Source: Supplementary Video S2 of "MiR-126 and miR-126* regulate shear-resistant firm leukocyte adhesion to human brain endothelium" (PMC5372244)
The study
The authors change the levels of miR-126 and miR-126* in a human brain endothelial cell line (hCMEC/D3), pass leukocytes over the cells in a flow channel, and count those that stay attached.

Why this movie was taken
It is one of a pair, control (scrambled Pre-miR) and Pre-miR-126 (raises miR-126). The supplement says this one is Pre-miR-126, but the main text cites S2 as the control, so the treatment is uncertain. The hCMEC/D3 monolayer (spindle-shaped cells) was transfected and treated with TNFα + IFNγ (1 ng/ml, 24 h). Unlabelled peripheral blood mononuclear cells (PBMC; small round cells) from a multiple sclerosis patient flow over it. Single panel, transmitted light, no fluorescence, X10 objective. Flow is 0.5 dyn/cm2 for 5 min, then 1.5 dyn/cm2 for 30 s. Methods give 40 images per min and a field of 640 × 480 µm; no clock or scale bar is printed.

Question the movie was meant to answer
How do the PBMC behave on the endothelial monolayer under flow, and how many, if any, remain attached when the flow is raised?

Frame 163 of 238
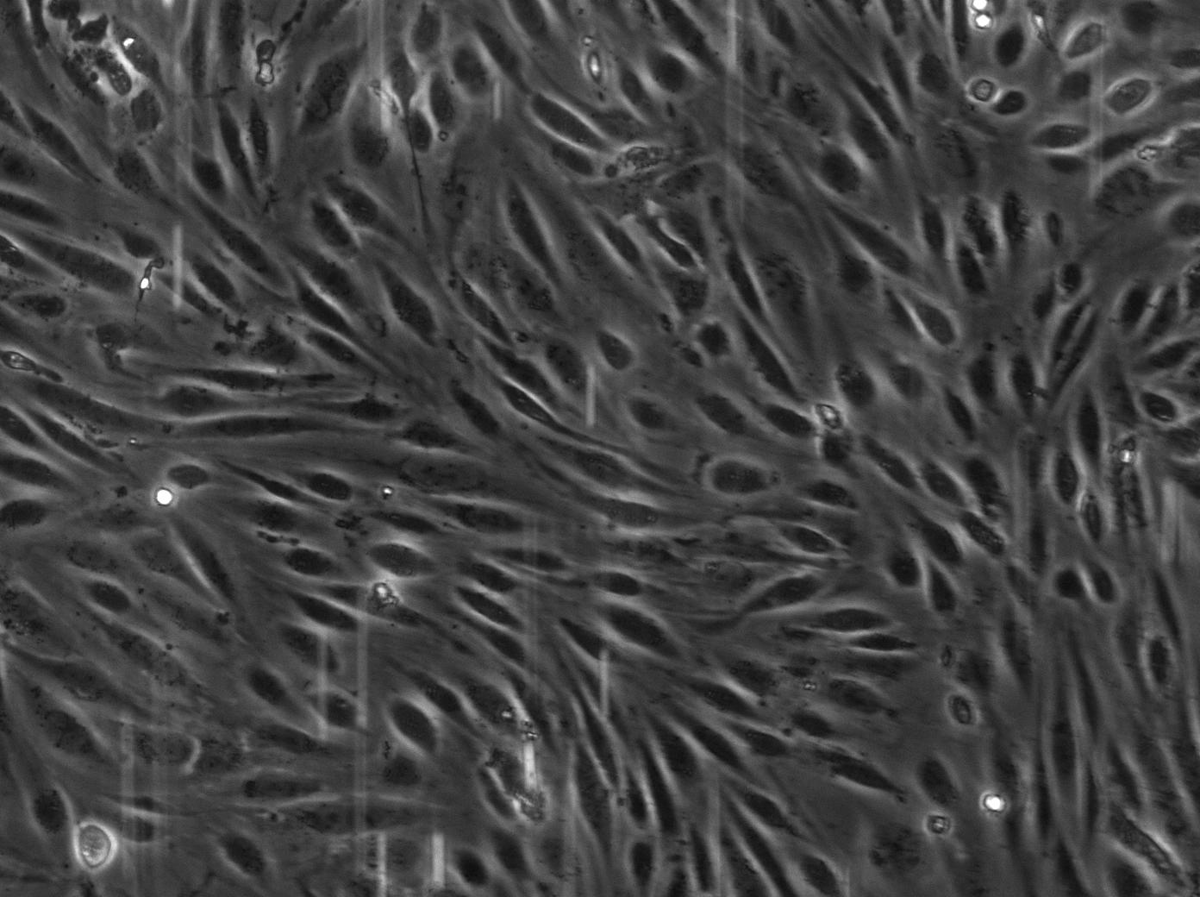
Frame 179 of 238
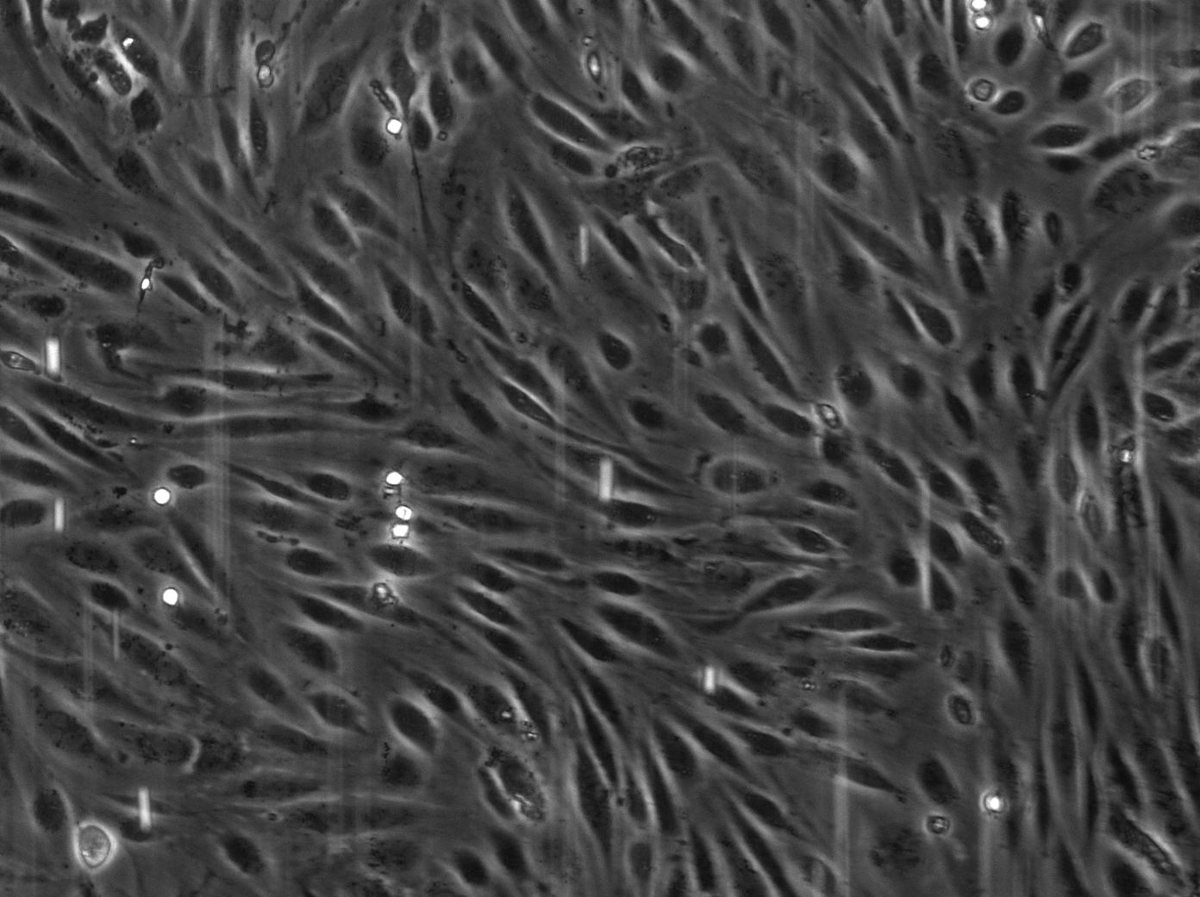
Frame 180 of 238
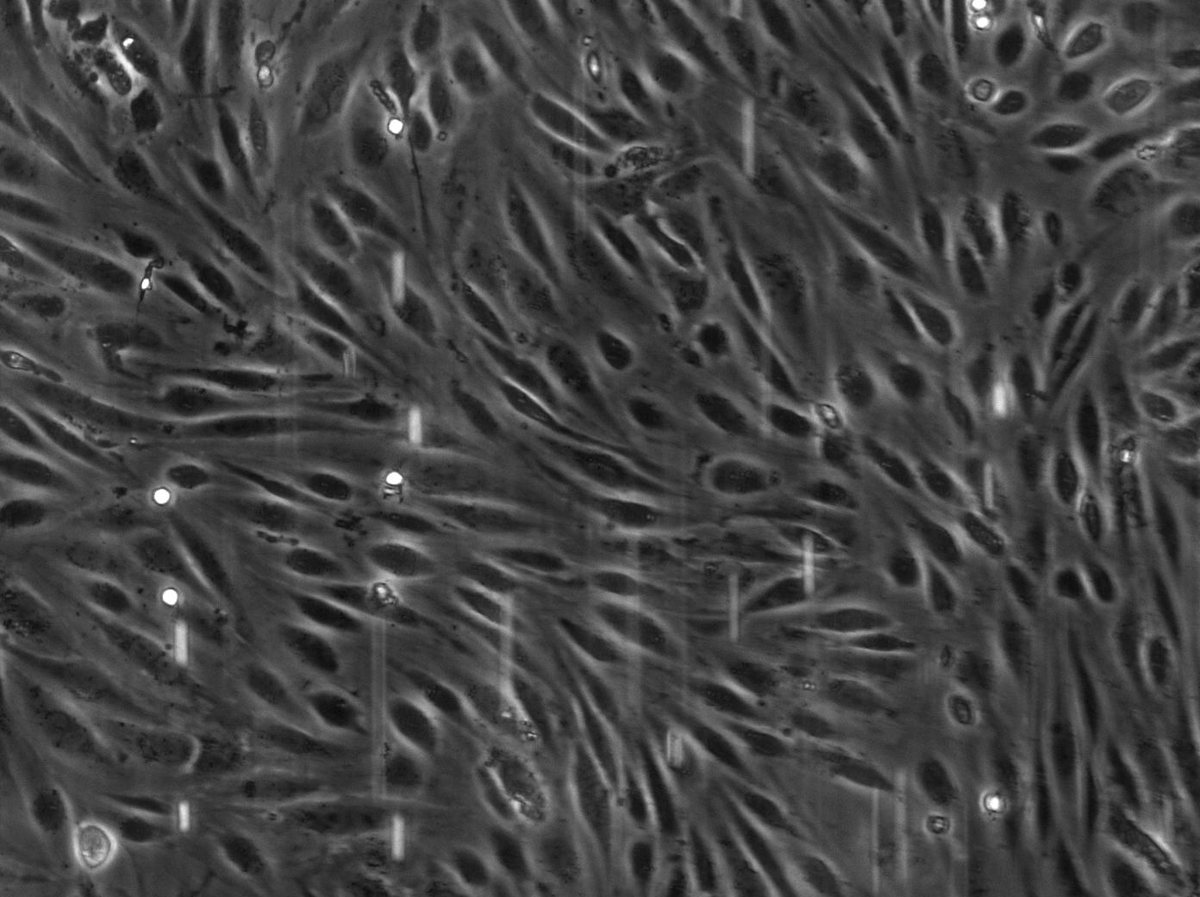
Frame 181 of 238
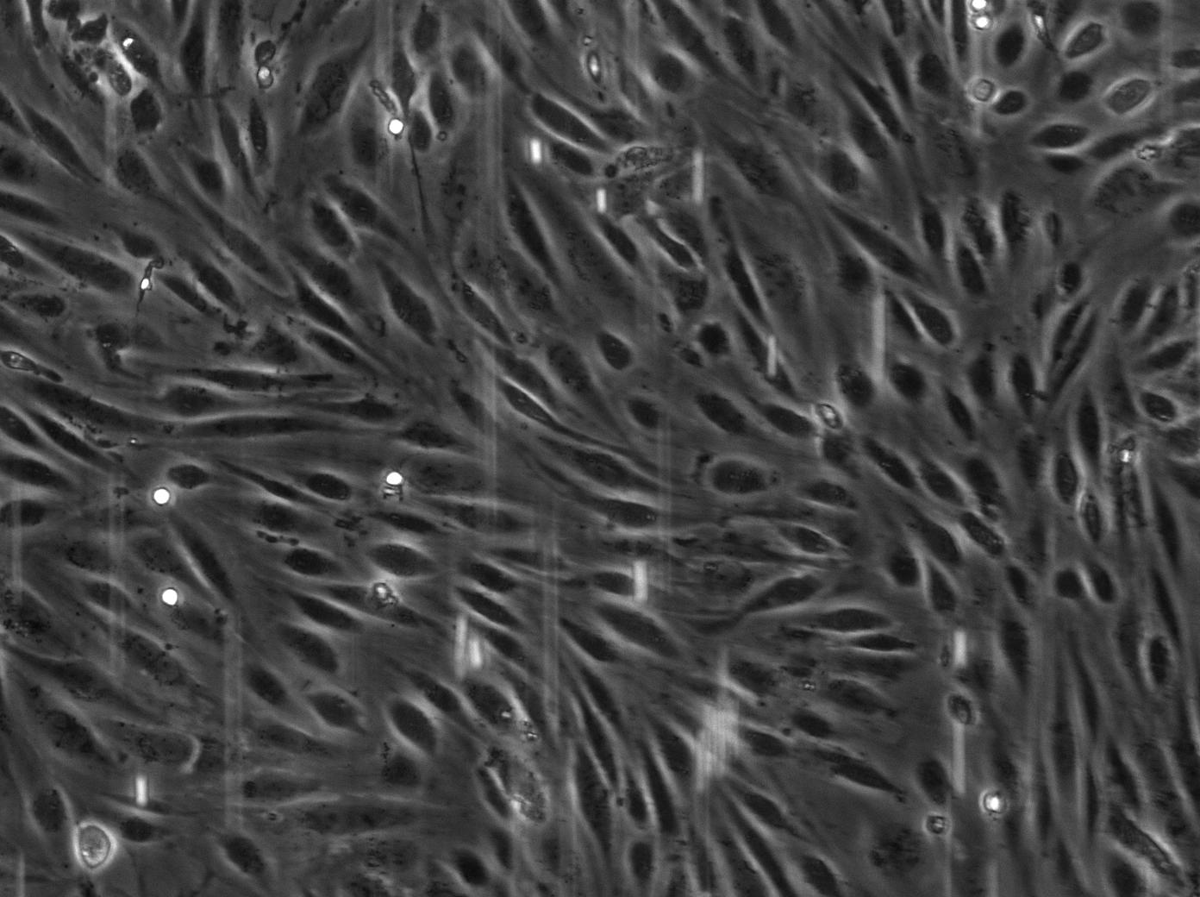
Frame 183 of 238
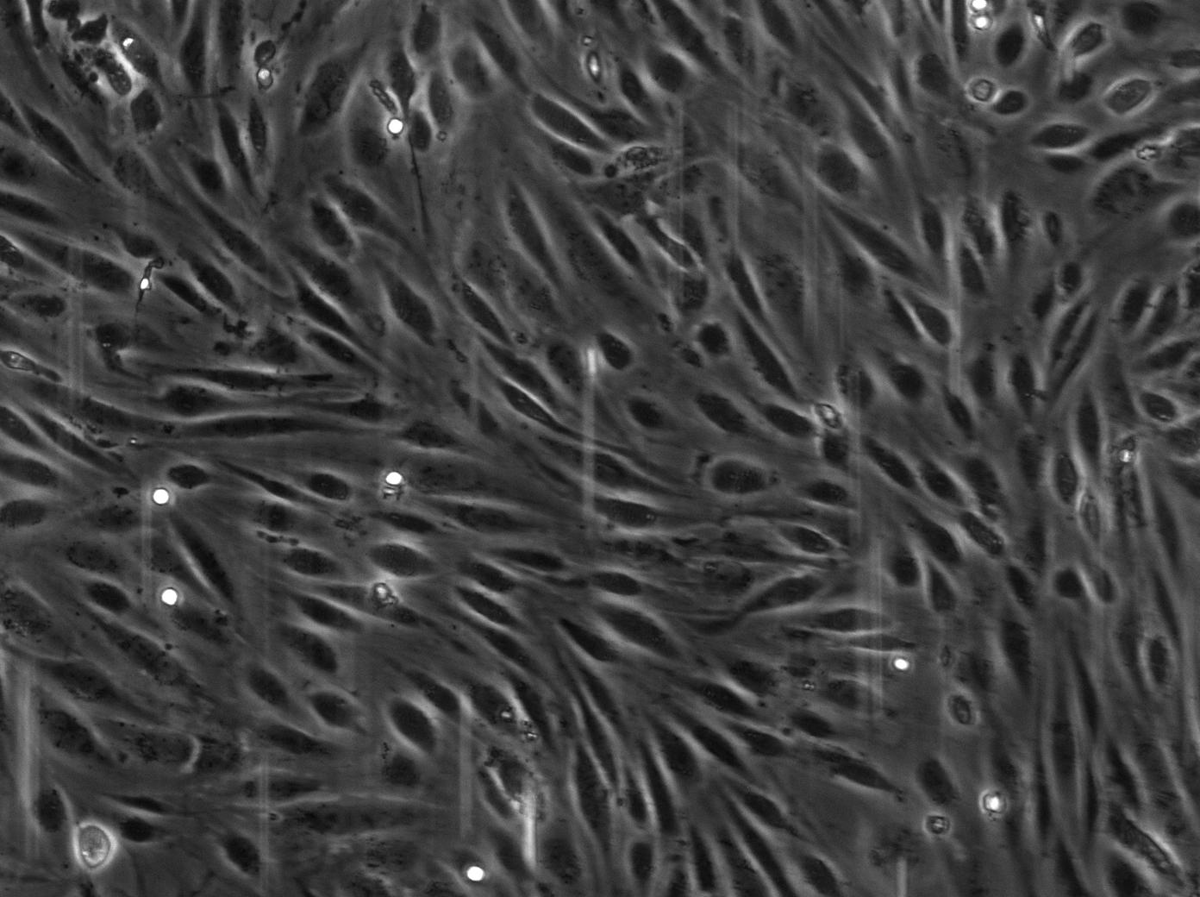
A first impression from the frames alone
Lasting captures seem to cluster beside rounded, granular or dying-looking endothelial cells. Seen: about half or more of the lasting arrests lie within a few cell widths of a round, granular or refractile body present from frame 1, although such bodies occupy little of the sheet. The left-hand pair is an exception, lying on ordinary spindle cells. Inference: stressed or dying cells may expose more adhesion molecules, matrix or chemokine, or may simply protrude and intercept near-wall cells. If so, the count would partly measure monolayer damage rather than the effect of miR-126 on VCAM-1. Few cells and selection by eye make this tentative.

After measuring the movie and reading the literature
No clear link between captures and damaged-looking cells
Eight of twelve lasting blood-cell captures in this movie lie within 32 µm of a round or debris-like body, but only two lie within 13 µm and the wider pattern is absent among 52 captures in the paired movie, so at most a weak effect on a few cells remains possible.

The tests that would settle this, staining for dying cells and adhesion molecules, blinded marking and more fields, cannot be run on these files. What can be tested is position. I marked 28 round, granular or refractile bodies in frame 1, tracked new persistent bright cells after drift correction, and compared first captures with random positions, with the same columns shuffled along the flow, and with passing cells.

The reader's count holds in this movie. Eight of twelve capture sites lie within 32 µm of a body, where 3.2 to 4.4 were expected (p 0.005-0.03). "Beside" is too strong: two lie within 13 µm and three within 21 µm, neither clearly above chance, and five of the eight sit 27-31 µm away. The excess is fragile: p is 0.04 after correcting for choice of radius and 0.05 with the right-hand pair counted once.

It does not repeat. In Video S1, 11 of 52 first captures lie within 32 µm of a body, where 11 to 12 were expected, and the median distance matches chance. Power there was 98% for a quarter of captures being drawn to bodies but 48% for a tenth, so a large effect is excluded and a small one is not.

Some results go the other way. Pooling both movies, 7 of 64 captures are within 13 µm against 3.4 expected (p 0.044) and 31 of 64 within 43 µm against 23.4 (p 0.026), uncorrected, while the two distances between are not significant. A weak contact effect therefore stays possible, at about 12%. In S1, captures also favour bright edges of ordinary spindle cells (23 of 52 against 11.4), but not in this movie (1 of 12 against 1.4). That is post hoc and unexplained.

Clearer is clustering of PBMC on PBMC. In S1, 25 of 97 arrests land within 13 µm of a cell already attached, against 7.5 by chance, 20 of them on the lower side, the way most slow tracks drift. The authors already describe single captures followed by branched strings, and show them in Fig. 3G; Fig. S1C shows adherent cells partly in lines.

The paper does not relate captures to damaged cells in the passages and figures I opened. Fig. 1B shows patchy VCAM-1, Fig. 7 only bulk levels. Published work ties hotspots to uneven ICAM-1 rather than VCAM-1, in neutrophils. None of this was tested here. I conclude that the claimed damage bias in the count is unsupported by 64 first captures in two fields.

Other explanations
1. Stressed or dying cells are stickier (first reader), about 10-15% as a weak contributor. For: pooled 7 of 64 near-contact against 3.4, p 0.044. Against: main and S1 each non-significant; within 40 px only 3 of 28 bodies in main and 9 of 28 in S1 have a capture. Untested: whether any body is dying or carries more adhesion molecule.
2. Bodies protrude and intercept near-wall cells, about 5%. Would predict contact captures and an upstream or downstream bias; offsets are mixed in sign, in main mostly sideways at 40-55 px for the farther ones.
3. Regional factor: a stickier patch that also holds more bodies (for example upper right of main), about 10%. Fits the 30 µm distance; absent in S1; untestable with one field.
4. Tracking artefact: drifted baseline bodies read as arrests. Real for two main hits and several S1 hits, which were removed; does not explain the rest.
5. Captures favour bright edges of ordinary spindle cells: in S1, 23 of 52 within 25 px of automatic features that are not on hand-marked bodies, expected 11.4, p <0.001; not in main (1 of 12, expected 1.4). Post hoc, one movie, cause unknown; it shows captures need not be uniform even away from damage.

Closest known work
Nearest opened: PMC5372244 (source, by passage): single capture, then strings around captured PBMC. Same as the secondary clustering here; says nothing about damage.
PMC9827561 (opened by passage): uneven ICAM-1 sets neutrophil adhesion and transmigration hotspots; the authors state VCAM-1 and E-selectin do not mark hotspots as ICAM-1 does. Same: non-random sites; differs: neutrophils, no dying cells. It also weakens a VCAM-1 patch explanation.
PMC10407253 (opened by passage): primary adhered neutrophils promote later adhesion; notes neutrophil binding to adherent neutrophils through L-selectin. Same: secondary capture; differs: cell type.
PMC4888311 (opened by word search, a check, no match for cluster, string, debris, apoptosis): same group, miR-155, same assay type.
Searches on apoptotic or dying endothelium returned no test of capture position against dying cells. What is left as new: nothing established.

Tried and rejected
First registration script gave no output, replaced. Texture-based automatic bodies outlined halos of healthy cells, not used. Loose detector (about 200 features) gave an S1 excess that lies on ordinary cell edges rather than on marked bodies (23/52 v 11.4, against 5/52 v 3.2, p 0.22, on bodies) and is absent in main. Counting all arrests gave smaller p values, but includes secondary captures and halo duplicates. My first version said six of eight main sites lay at 27-32 µm; the distances give five of eight. Limits: one marker, not blind, end frame seen first; one field per condition; death cannot be judged in phase contrast.

